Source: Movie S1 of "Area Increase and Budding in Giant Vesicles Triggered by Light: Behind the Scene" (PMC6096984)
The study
The authors use giant unilamellar vesicles, cell-sized synthetic lipid bilayer spheres used as model membranes (no living cells), and ask how the membrane responds when a water-soluble light-switchable molecule, F-azo, changes configuration. UV light (365 nm) switches F-azo from trans to cis; blue light (470 nm) drives the reverse switch.

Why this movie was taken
It is the basic record of one vesicle under the two kinds of light. The vesicles are made of one lipid, DOPC, and were incubated for 1-2 h with F-azo (final 0.25 mM). Sucrose inside and glucose outside make them look dark on a lighter background in phase contrast; there is no fluorescent marker. The vesicle is irradiated first with UV and then with blue light; changing filters takes about 15 s, during which constant monitoring was not possible. Picture size 60 x 38 µm. Several round objects are in view; the text available does not say which is the vesicle of interest. No clock is visible in the first and last frames, and playback speed is uncertain.

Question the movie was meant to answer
Does the shape of a vesicle change under UV and then under blue light in the presence of F-azo, and if so, how?

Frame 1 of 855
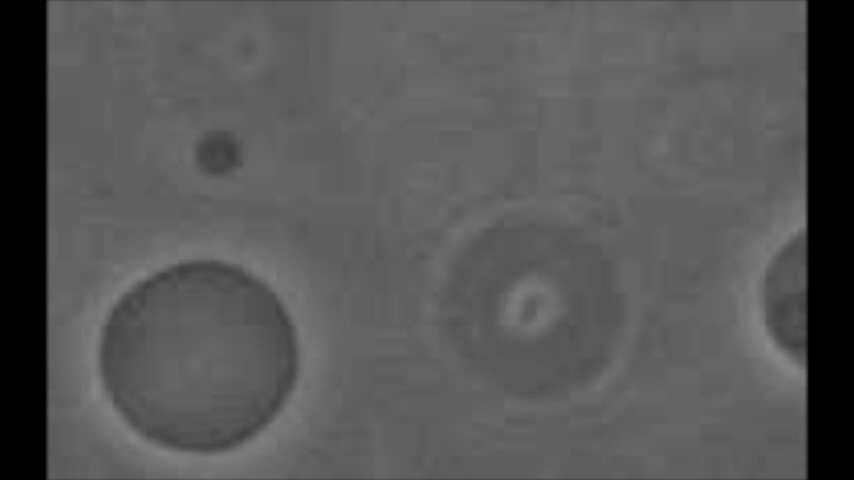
The vesicles are closed sacs of fluid DOPC bilayer about 5 nm thick, with no cytoskeleton or proteins, so their shape depends on membrane area, enclosed volume and preferred curvature. Sugars cross the bilayer very slowly, so osmotic balance nearly fixes the volume. A bilayer also tears after stretching only a few percent, so any large shape change needs spare or newly added area. F-azo has had one to two hours to reach the membrane and probably sits partly among the lipids. In azobenzenes generally, the trans form is straighter and less polar than the bent cis form, so UV could change how much F-azo inserts, how much area each molecule takes up, and how the two leaflets balance. Blue light then tests whether any response reverses.

For now, the sharply focused vesicle, roughly 15 µm across, has a nearly circular, smooth outline with no visible buds or coarse undulations. That outline does not settle how much spare area it has: gravity can flatten a sugar-filled vesicle into a disc that still looks like a sphere from above (PMC10625111). Its dark rim shows that it still holds sucrose, so the membrane is intact, but its centre is as pale as the medium, which would suit a flattened body or a phase-contrast shading effect. A small round body, probably another vesicle, lies nearby; a similarly large round object sits out of focus, and another vesicle is cut off by the field edge. Nothing here shows a light response yet, and fine tubes or folds could be hidden below resolution.

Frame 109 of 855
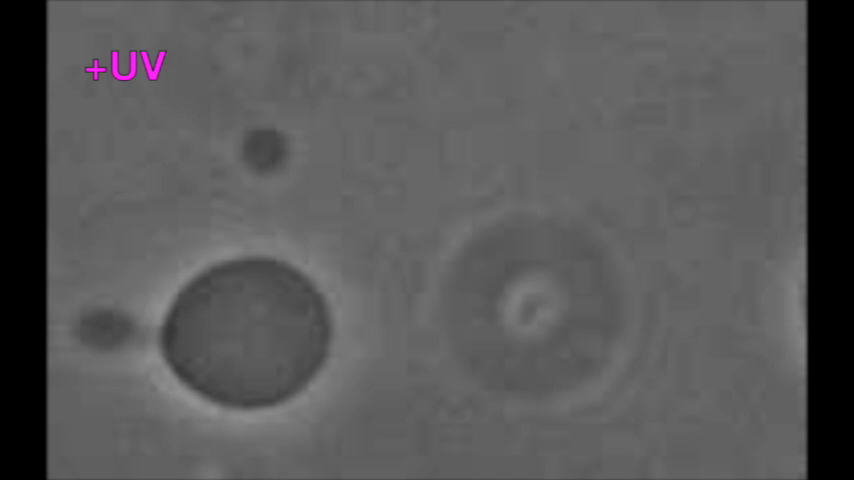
Under UV the vesicle deforms strongly and sends part of its membrane outward as a bud. Before UV its outline wavers slightly, so the membrane was not fully taut. The outline loosens shortly after the background brightens a little, which probably marks the lamp coming on: the vesicle becomes uneven, then a long, floppy body about 19 µm in length with shallow waists, then a pear. Between two successive camera images the pear's narrow end becomes a separate bud, 3.5-4 µm across, apparently joined by a thin neck, so neck closure is the fastest step. The body then rounds, still tapering toward the bud.

Probably bent cis F-azo occupies more area among the lipids, and more expansion in the outer leaflet would favour outward curvature; in vesicles containing an azobenzene lipid, UV both enlarges the membrane and drives outward budding (PMC10625111). Whether area is added here cannot be read directly. The body's outline shrinks from about 15 to 12.3 µm, far more than this small bud explains if both shapes are spheres, so the starting vesicle may have been flattened, with spare area already present. The rim stays dark, arguing against massive leakage. The out-of-focus object shows no response, but it also stays fixed while the vesicles drift, so it is a weak comparison. Whether UV acts through F-azo needs an F-azo-free control.

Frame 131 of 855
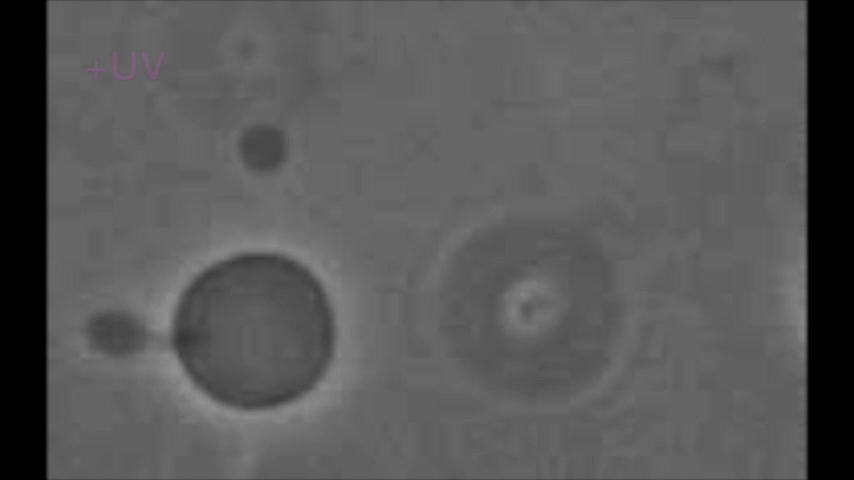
The vesicle settles into a two-part shape: a nearly spherical body and an attached bud, joined by a thin neck. At the start the body still tapers toward the bud. That taper gradually retracts until the membrane meets the neck at an abrupt junction, while the bud stays about the same size and distance away and moves with the body. The thin dark link is now clearer, strengthening my earlier inference that the two are connected.

Probably the fast, floppy phase has ended because bud and neck now hold much of the excess area, leaving the body close to the smallest surface for its volume. A membrane favouring outward curvature, plausibly through F-azo in its outer leaflet, could stabilise such a narrow neck, though the neck's width is unresolved. A dark patch just inside the body's rim may be neck membrane overlapping it, or another small bud. The body remains dark, so there is no sign of rupture. The fading UV label does not show when illumination stopped.

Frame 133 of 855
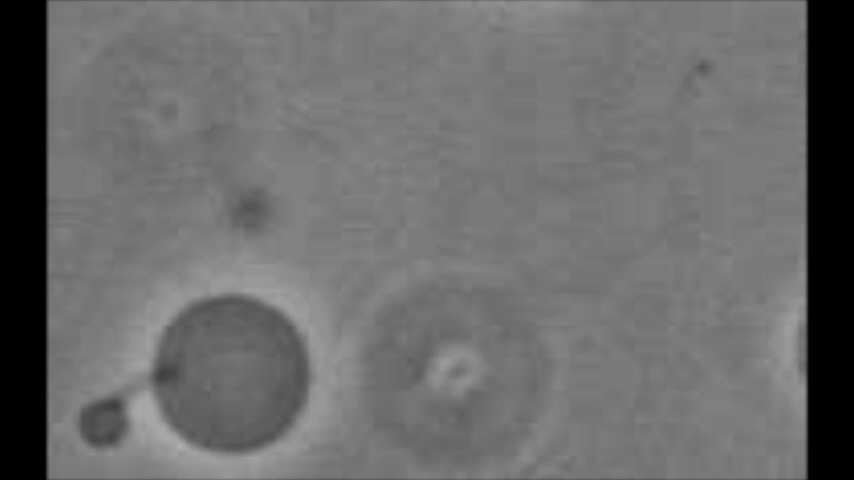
The vesicle keeps its body-and-bud form across what is probably the filter change. The scene jumps within a single frame: the UV label disappears, the background brightens and neighbouring vesicles shift by different amounts, so some unseen time (perhaps about 15 s) has passed. Across that gap, the body stays nearly spherical and about the same size, and the bud stays a similar distance away, still linked by a thin neck.

The bud has swung around its attachment point, so the neck now runs obliquely, as expected for a flexible fluid-membrane link moved by flow or thermal motion. The dark patch stays at the neck's root, favouring neck membrane or a small bud there over chance overlap.

If UV was off, the shape does not need continuous illumination. Fluorinated azobenzenes often stay cis for hours or longer in the dark, so F-azo is probably still mostly cis. No blue-light reversal is visible yet, nor can I tell whether blue light is on.

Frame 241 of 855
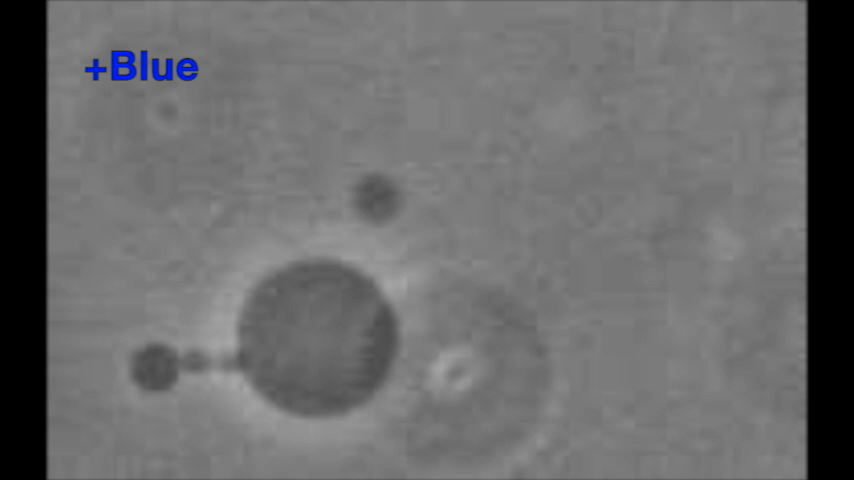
The vesicle has not reversed its budding early in blue light. The body keeps a smooth, circular outline of about the same size and the terminal bud does not shrink, so little stored membrane seems to have returned.

What changes is the link, which now shows as a small bead between body and bud, with another swelling near its root. As the link swings, the dark patch moves from inside the body's rim to its edge and then merges with the link. That supports a small bud or neck membrane there, seen earlier in overlap. The bud's centre also moves from about 11 to 13-14 µm from the body's centre, probably because the link is tilting into the focal plane, though real lengthening is possible.

A thickening was already present before the blue label appeared, so the beads may have formed under UV. Alternatively, F-azo returning to trans could shrink membrane area and raise tension, which pearls membrane tubes in other systems. The vesicle drifts across the out-of-focus object without deforming; as that object has stayed fixed since the filter change, it is probably on another plane and not a freely floating neighbour.

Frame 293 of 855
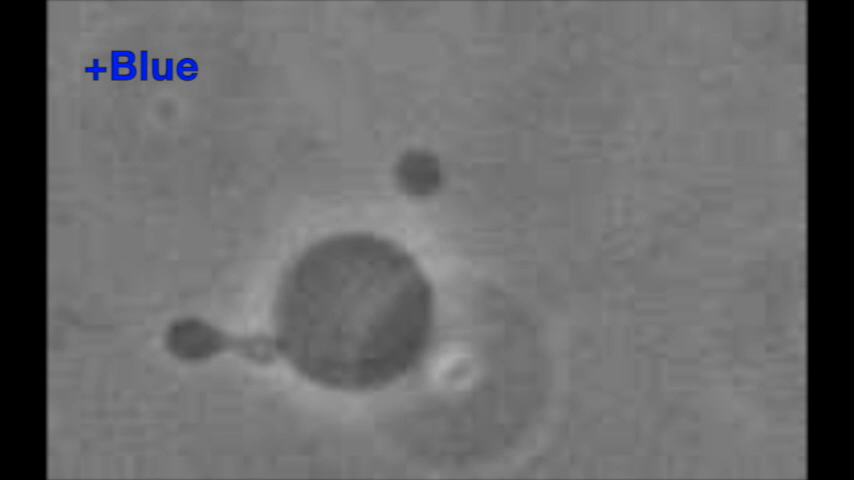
The link between body and bud begins to remodel under blue light, perhaps the first sign that the narrow necks made under UV are loosening. Its two separate beads stay distinct at first while the link bends and straightens, then fade into a more even, blurred strand. By the end the bud is a teardrop that tapers into the link, where it had met it abruptly, and a pale-centred swelling lies near the body, probably a bead out of focus.

A wider neck is what I would expect if F-azo returning to trans lowers the membrane's preference for outward curvature, because tight necks then cost more bending energy. A bead overlapping or fusing with the bud could look similar, and the taper is very recent. Fading beads weaken my suggestion that rising tension was pearling the link.

The body stays spherical and dark, with its size and distance from the bud almost unchanged, so little membrane has been reabsorbed.

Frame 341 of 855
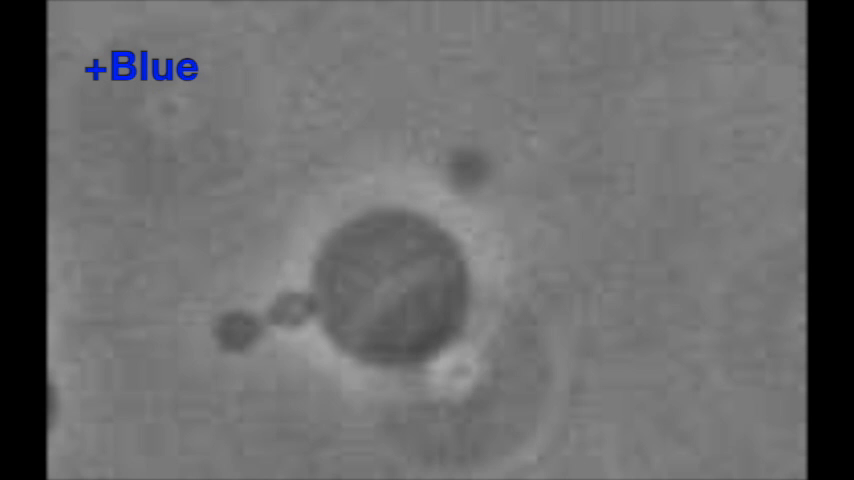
The membrane link is reorganising into a single larger bead, so the vesicle now forms a chain of body, intermediate bead and terminal bud. The blurred strand first draws out into a spindle, then rounds up into a lemon-shaped swelling approaching the bud in size, with pinched connections on both sides. The bud loses its teardrop taper and becomes round again, so the taper was temporary and no longer supports my idea that its neck was opening.

Fewer, larger beads would fit a falling preference for outward curvature as F-azo returns to trans, because beads of wider radius then cost less bending energy. Lipids and fluid could redistribute through open necks, or small beads could fuse. Some of the apparent growth may instead be the bead shifting in depth, since its centre is still pale and the small neighbouring vesicle also blurs.

The body remains spherical, dark and much the same size, and the bud's distance from it only fluctuates, so reabsorption is still not evident.

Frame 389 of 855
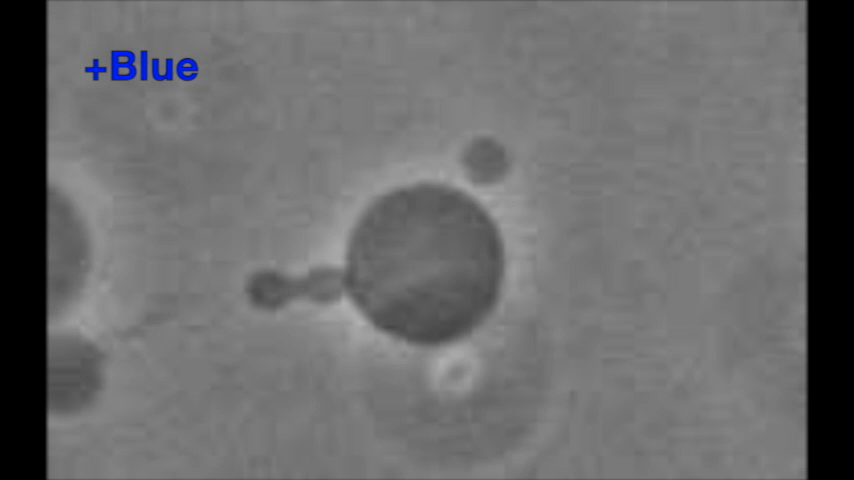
The vesicle holds its body, bead and bud arrangement, and the clearest change is that the intermediate bead shifts from a lemon-shaped swelling to a rounder one. Its persistence makes a stable membrane compartment likelier than a passing fold of the link. The bead is darker than the medium, suggesting it encloses sucrose like the body and bud, but it stays clearly paler than the bud, often with a pale centre, even though the small neighbouring vesicle is back in sharp focus from early in the interval. Focus alone therefore explains the paleness poorly; the bead is probably thinner than the bud along the line of sight, or lies at a slightly different height.

The bridge between bead and bud ends up looking short and relatively thick, giving the pair a dumbbell outline. That could mean the neck is opening as F-azo returns to trans and outward curvature becomes less favoured, but its apparent thickness varies and earlier tapering proved temporary.

The chain swings straighter while the bud stays about as far from the body, whose size is unchanged within measurement error. Blue light has therefore reshaped the projection without visibly returning it to the body. Other dark vesicles drifting into view show no clear shape response.

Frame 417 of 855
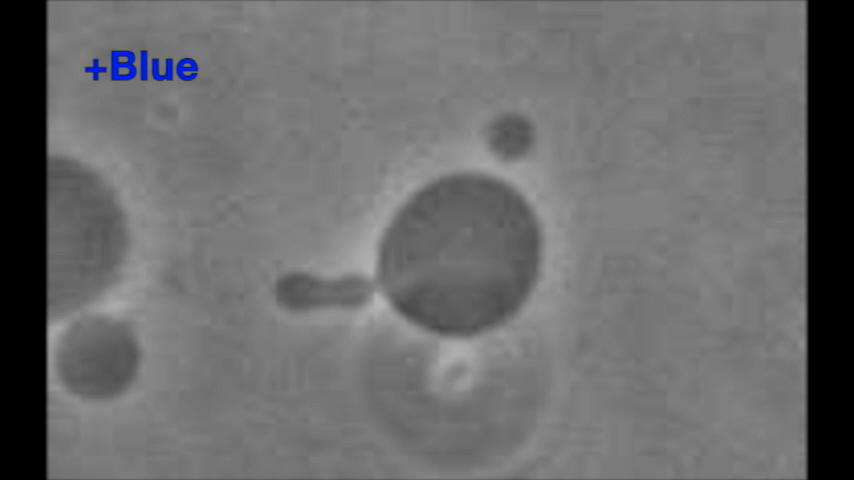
The vesicle's projection is turning from a bead and a bud into one continuous compartment, the clearest sign so far that blue light loosens a neck made under UV. The bridge between them thickens progressively, first as a dumbbell and then as a short rod with only a shallow waist. This strengthens my tentative reading of neck opening, although it could still pinch again. The connection to the body stays tight, and the projection's length is nearly unchanged.

A cylinder has half the mean curvature of a sphere of the same radius, so this change fits a weakening preference for outward curvature, probably as F-azo returns to trans.

The body, still dark and about the same size, now departs slightly from a sphere, its outline flattening and skewing in changing directions. It therefore seems to have a little slack membrane, perhaps drawn from the projection, though flow could also deform it. That argues further against high tension, but wholesale reabsorption has not occurred.

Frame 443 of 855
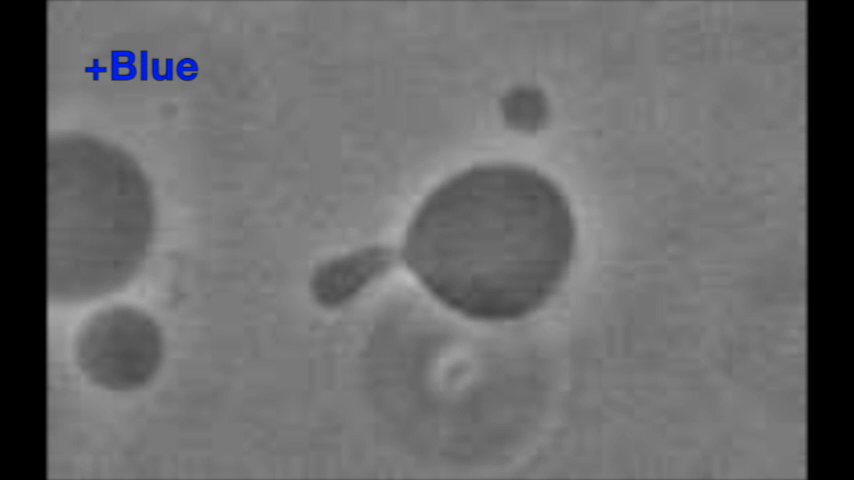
The vesicle completes the merger of bead and bud: the shallow waist between them disappears, leaving one smooth rod that then becomes a club, broad at its free end and tapering toward the body. The waist does not pinch again, so the neck-opening reading now looks firmer. Lipid and enclosed sucrose solution can probably move freely along the joined compartment, letting it adopt a smoother shape as F-azo returns to trans and outward curvature becomes less favoured.

The remaining neck to the body stays narrow, but the body's outline keeps shifting and ends drawn out toward it, like a blunt lemon. This resembles the tapered body seen under UV before the neck tightened, so the same path may be starting in reverse. It is recent, however, and the slack membrane fluctuates, so a passing undulation or drag from the swinging projection could look the same. The projection shortens only marginally and the body's size is almost unchanged, so any reabsorption remains unproven.

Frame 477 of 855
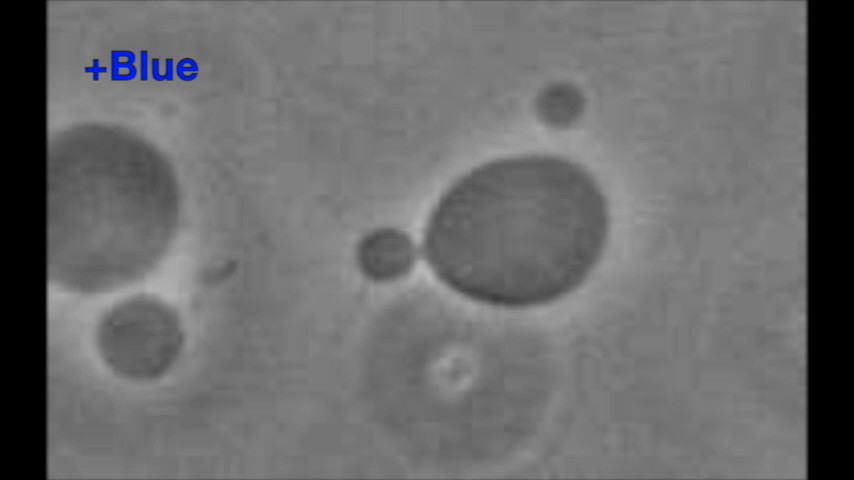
The vesicle is now probably returning stored membrane from its projection to the body, the first good evidence of reabsorption under blue light. The club first shortens into a pear, then rounds into a single sphere about 4-5 µm across, pressed close to the body by a short, tight neck. It grows wider as it shortens, so tilting alone is an unlikely explanation. A sphere encloses a given volume with the least membrane, so this rounding should free area even if little fluid leaves.

Over the same interval, the body lengthens into an egg pointing toward the neck, as expected if it receives that spare area while keeping nearly the same volume. Its elongation persists, so my "passing undulation" explanation now looks unlikely.

One larger sphere replacing a chain of smaller parts fits weakening outward curvature as F-azo probably returns to trans. The neck still looks narrow, so the bud has not reopened into the body. Both compartments stay dark, arguing against rupture.

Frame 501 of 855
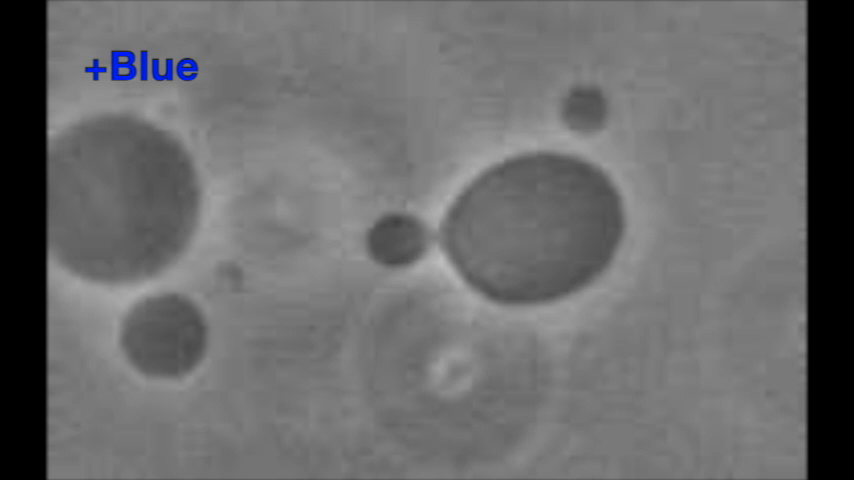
The vesicle pauses as a body with one spherical bud, so reabsorption does not visibly advance. The bud stays about 4-5 µm across and dark. Once spherical, it has little spare membrane left to give unless its sucrose solution also drains into the body, so the tight neck, or the bending cost of widening it, may now be the bottleneck.

The body keeps its size and its axis toward the bud, but its near end sharpens into a pear-like taper and then blunts slightly. That persistent asymmetry supports real slack membrane in the body, with thermal undulations or drag from the bud probably varying the tip. The link is still narrow and finishes slightly longer and fainter, so the taper is not yet a widening neck. F-azo's return to trans may still be continuing, but this pause cannot show it. The larger vesicles nearby stay round, so any response may depend on each vesicle's spare area.

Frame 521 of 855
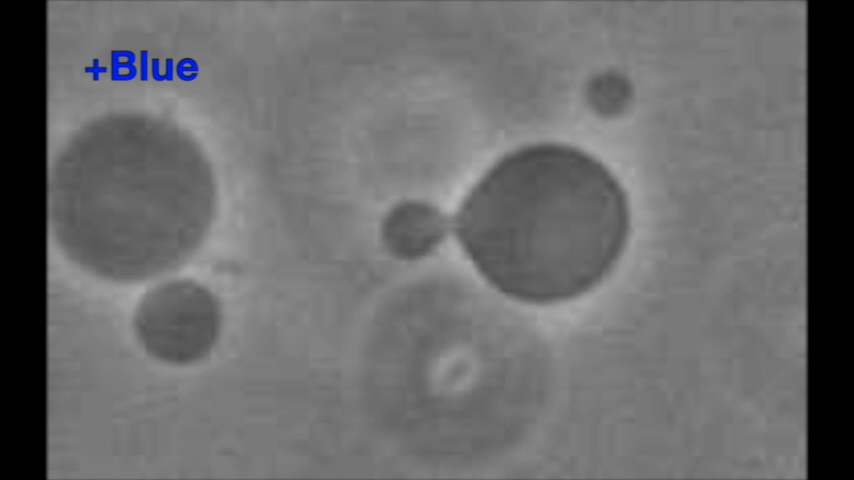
The vesicle's body and bud now taper toward each other, suggesting that the membrane around the tight neck is relaxing. The body changes from an egg with an oblique axis into a teardrop pointing at the bud: its far side rounds up while its flanks near the neck straighten into a cone. The bud, still about 4 µm across, gains a slight point on its facing side. The faint link becomes a short, darker bridge, like the centre of a bow tie.

Slack membrane in the body thus seems to gather beside the neck, as expected if F-azo's probable return to trans weakens the outward curvature that favoured an abrupt, narrow neck. This revives the neck-opening idea I withheld in my last note, though the bridge's true width is still close to the resolution limit, and drag or a focus shift could contribute. The bud has not shrunk, so its sucrose solution has not visibly drained. The nearby vesicles stay round, though taut vesicles would resist a flow that could pull on this slack one.

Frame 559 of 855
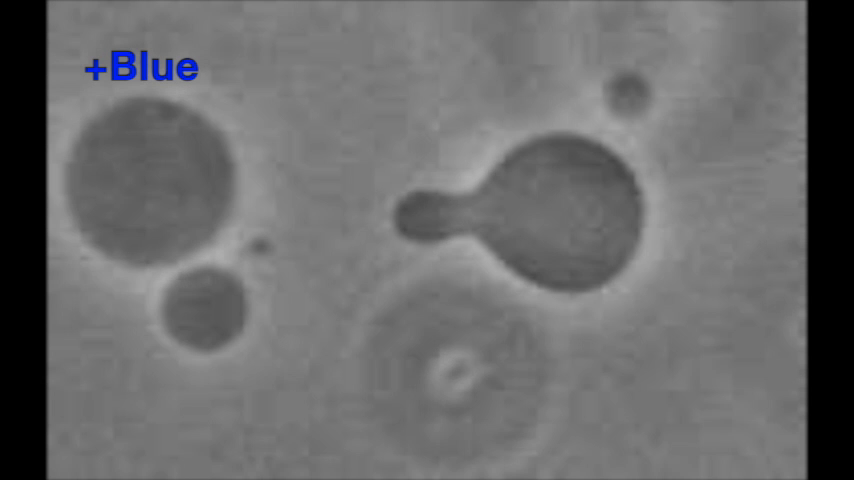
The vesicle's neck opens under blue light, so the bud is now a short finger continuous with the body. The tight constriction becomes a short bridge about 2 µm wide, which at first varies in width and contrast, then widens to nearly 3 µm, about two-thirds of the finger's own width. Both sides of the neck are now clearly resolved, and the widening outlasts these fluctuations, so focus or passing drag no longer explains it well.

In membrane theory, a closed neck stays stable only while the preferred outward curvature is at least the mean of the two spheres' curvatures (PMC7021675), here roughly 0.3 per micrometre for spheres about 12 and 4 µm across. Probably enough F-azo has returned to trans to cross that threshold, letting the neck relax into a smooth saddle. This reverses the tightening seen under UV.

The finger stays about 4 µm wide, the body about 12 µm and the overall length near 20 µm, so the opening has joined the two compartments before any net transfer of membrane or sucrose solution between them can be measured. The finger flexes briefly, then rounds, still dark. The neighbours remain round.

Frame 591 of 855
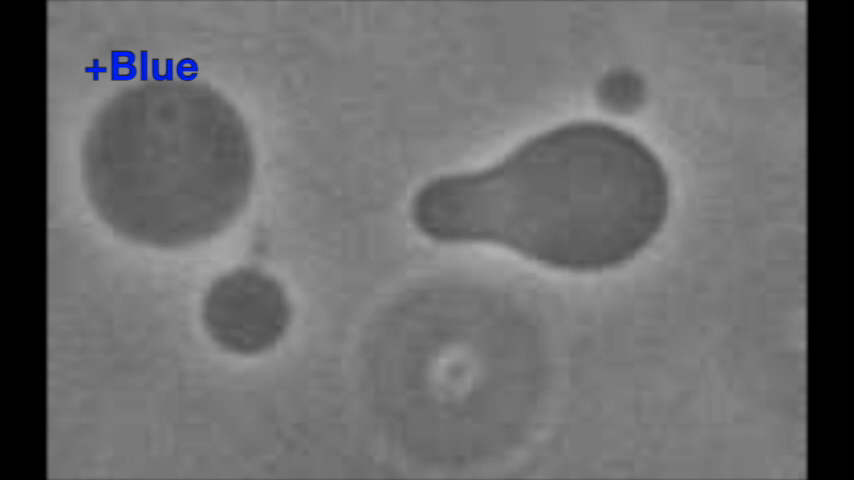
The vesicle smooths from a body with a distinct finger into one continuous pear, as its open neck lets the two parts share contents and membrane. The neck widens from about 3 to nearly 5 µm until almost no waist remains, and the finger's tip broadens from just over 4 to nearly 5 µm. The body meanwhile narrows slightly, from roughly 12.3 to 11.6 µm, with its shoulders sloping into the finger, while overall length hardly changes.

Sucrose solution is therefore probably moving from body to finger, so the bud is being absorbed into a shared shape and is not simply draining away. Fewer tightly curved regions are what I would expect as F-azo probably continues returning to trans and outward curvature becomes less favoured. The persistent elongation shows that excess area remains; blue light has so far redistributed it rather than removed it.

The pear resembles the one seen under UV before the neck tightened, supporting a reversed path. The interior stays dark, and the focused neighbours stay round.

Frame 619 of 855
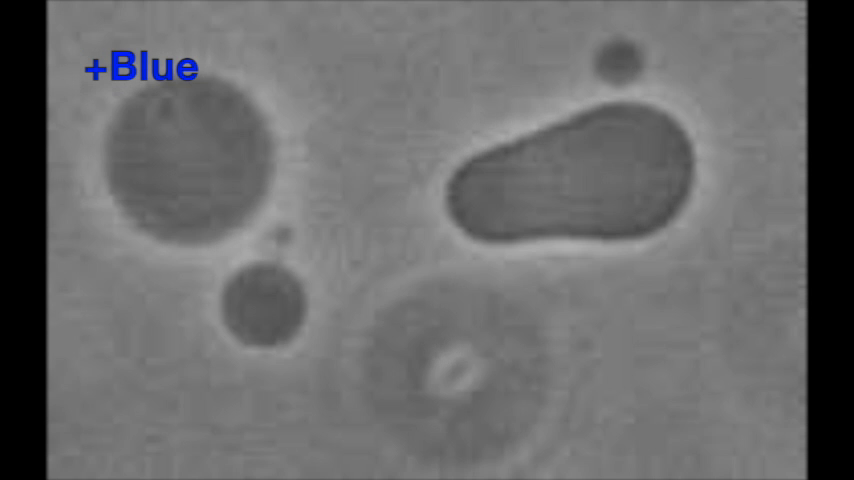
The vesicle is losing its head-and-tail asymmetry: the pear becomes a stout, tapered cylinder as sucrose solution probably keeps moving from the wide end into the former bud. The narrow end swells from about 5 to 6-7 µm while the wide end slims from about 11.6 to 10.8 µm, and the length stays near 20 µm. The change is slow at first, takes a quick step about midway, then slows again. One flank becomes straight, whereas the other wavers between straight and faintly hollow, leaving the body slightly bent; thermal undulation of slack membrane could explain that, and could also contribute to the step.

In curvature models of vesicles with fixed area and volume, a pear gives way to a more symmetric elongated shape as preferred outward curvature falls, so this fits F-azo's probable continuing return to trans. It also approaches the long body that preceded the pear under UV, extending the reversed sequence. The vesicle remains far from spherical, so substantial excess area persists. Its interior stays dark, and the focused neighbours stay round.

